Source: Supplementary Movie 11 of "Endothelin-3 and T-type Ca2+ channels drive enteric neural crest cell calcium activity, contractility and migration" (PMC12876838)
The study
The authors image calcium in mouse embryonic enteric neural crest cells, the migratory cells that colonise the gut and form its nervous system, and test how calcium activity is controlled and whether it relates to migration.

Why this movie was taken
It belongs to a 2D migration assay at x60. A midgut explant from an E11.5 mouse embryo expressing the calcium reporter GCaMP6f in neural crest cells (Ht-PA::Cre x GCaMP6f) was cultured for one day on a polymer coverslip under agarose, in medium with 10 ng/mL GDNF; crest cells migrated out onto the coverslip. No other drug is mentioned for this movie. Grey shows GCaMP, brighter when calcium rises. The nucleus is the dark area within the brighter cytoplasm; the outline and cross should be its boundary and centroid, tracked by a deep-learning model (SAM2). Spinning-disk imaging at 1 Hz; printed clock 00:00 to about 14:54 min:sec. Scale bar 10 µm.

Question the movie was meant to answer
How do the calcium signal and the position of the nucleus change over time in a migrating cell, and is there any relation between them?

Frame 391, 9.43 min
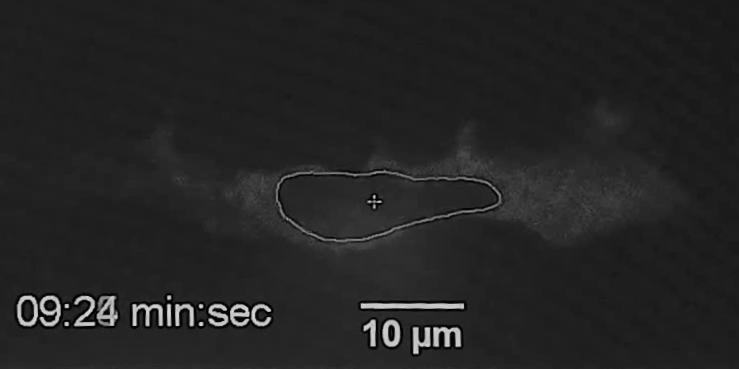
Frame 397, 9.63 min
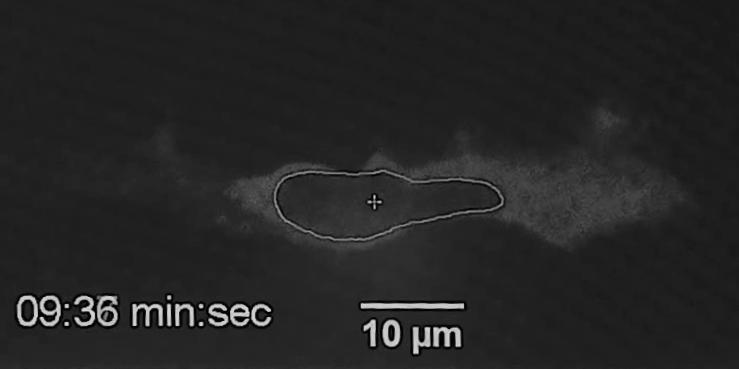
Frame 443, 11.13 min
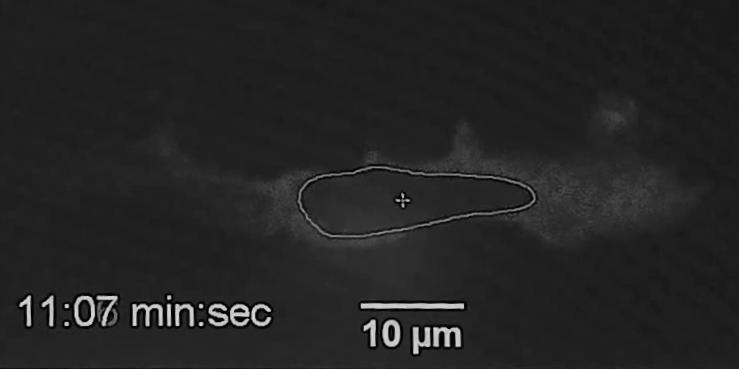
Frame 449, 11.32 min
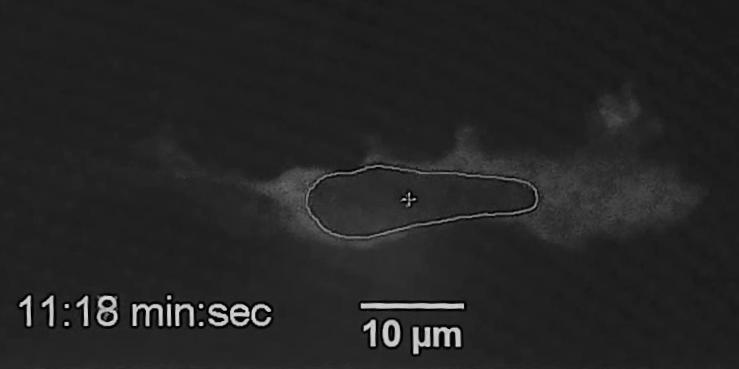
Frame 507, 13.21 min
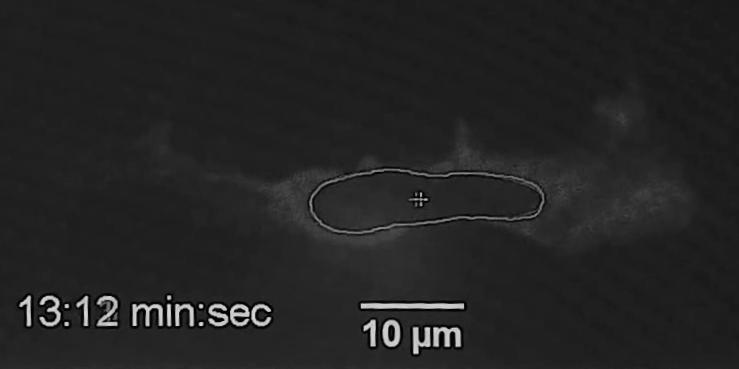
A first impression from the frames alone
An anchored side projection appears to shorten after each calcium spike and regrow before the next. Seen: the stub is tall just before the sixth spike (9:24), low from about 9:36 to 10:11, and tall again by 11:03. After the seventh spike (11:13) it is shorter by 11:28 and flat by 11:53, then tall by 12:45. After the eighth (13:41) it is shorter and broader at 13:51-14:27, with a thin spike again at 14:54. The longer process also withdraws to a stub after the fifth spike (7:32 to about 8:40). The notes treated these as separate fadings and regrowths; in order they make a shorten-regrow cycle following four consecutive spikes, more regular than the nuclear steps. Known: calcium can activate actomyosin contraction and sever or remodel actin. Inference: spikes may periodically retract a losing side branch, so calcium could act on protrusion lifetime more than on the nucleus. Dim signal and focus make its length uncertain, and flattening after the seventh spike took tens of seconds.

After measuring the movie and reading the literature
Side spike shrinks and regrows, calcium link unproven
A small side spike on a migrating gut-nerve precursor cell really does shrink and regrow, but only three of six measurable calcium flashes were quickly followed by fast inward movement, which chance could produce.

The deciding tests, a membrane marker and a calcium or myosin block, do not exist in this movie, and the timing test that could be run did not support coupling. After three of six measurable spikes, in one cell, the side process moved inward fast within about 30 s. Shifting the spike times gives as many matches in 18-26% of cases.

Enteric neural crest cells carry side branches as they crawl. The first reader proposed that one branch shortens after each of four calcium spikes and regrows before the next, so that calcium might prune losing branches.

The changes in length are real, as far as one dim focal plane can show. Under absolute and normalised thresholds the stub falls from about 3.3 to 1.3 µm after the sixth spike, regrows, falls from 3.2 to 1.0 µm after the seventh, and regrows to 3 µm. These falls outlast the calcium signal, so fading GCaMP alone does not explain them. Cytoplasm at the stub's base also dims after spike six, so focus or thickness changes add error.

The regularity fails. At the eighth spike the stub was already shortening before calcium rose, and lengthened afterwards. After the sixth spike shortening began at onset; after the seventh most came 20-35 s later. More inward movement came 49-76 s after the fifth spike, with no spike of its own. The longer process held its tip through spikes three and four.

The strongest event is at the fifth spike: the long process moved in about 4.4 µm in 23 s, the fastest inward movement in the measured period. The leading edge did not pull back after any of seven spikes measured, so this is not the whole cell shrinking.

The authors report four lamellipodium detachments after a transient (Fig. S17a). In their Movie 10 I measured one, about 40 s after onset. Their 3D traction figure does not resolve single transients.

The best account is nearly a tie: protrusion dynamics of the branch's own, aligned by chance (45%), or some spikes tipping it into retraction (40%). Cultured crest cells have unstable protrusions without added endothelin. Calcium can also stabilise filopodia, as in cancer cells, and blocking the endothelin receptor, which suppresses calcium activity, is reported to retract processes. Cause and mechanism are untested.

What is left beyond the source paper is a thin process, in one cell, that shortens and regrows repeatedly: a modest case of a known kind.

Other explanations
1. Some transients trigger or hasten retraction (about 40%), a small-branch version of the authors' lamellipodium detachment. For: fast inward movement after 3 of 6 spikes (5, 6, 7), including the largest one; falls outlast the calcium signal; Movie 10. Against: 3 of 6 not followed (3, 4, 8), latencies from about 0 to 35 s, p 0.18-0.26. Contraction, severing and calpain are untested.
2. Focus, tilt or brightness artefact (about 10% as main cause). For: dim thin structure in one plane; cytoplasm at the stub base dims from about 20 to 15 units at 401-417. Against: thresholds agree, changes outlast spikes.
3. Drag by the advancing nucleus or cell body on an anchored process (about 5%). Not tested.

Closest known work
Nearest: PMC12876838 (source; opened in passages): same assay, lamellipodium detachment after a transient, n=4. Differs: a broad lamellipodium and one withdrawal. Left as new: only that a thin side process, in one cell, shortens and regrows repeatedly, with an unproven link to calcium.
PMC5131347 (opened): ENCCs have numerous filopodia and unstable lamellipodia at baseline; EDN3 stabilises lamellipodia. No calcium imaging in the passages returned.
PMC5146291 (opened): L-type calcium entry stabilises filopodia through calpain-1 in cancer cells; opposite sign. It cites Robles 2003 and Gomez 2001 (filopodial transients, calpain, growth cones), which I did not open.
PMC7380942, PMC11378911 (abstracts): Rho/Rac protrusion-retraction oscillation. PMC3907062 (abstract): filopodial calcium oscillations in growth cones.
Searches in checks returned no direct match for calcium-paced retraction cycles.

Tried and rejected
Regular cycle after four consecutive spikes: rejected; spike 8 shortening precedes onset and spike 5 has a different course. Significant spike coupling: not found by four kinds of shift or random test. Pure brightness artefact: disfavoured. Whole-cell retraction at each spike: not seen; front edge +0.05 to +1.47 µm after 7 spikes, lower edge -0.17 to +1.42 µm after 8. First narrow kymograph missed the long process outside its columns; redone wider.

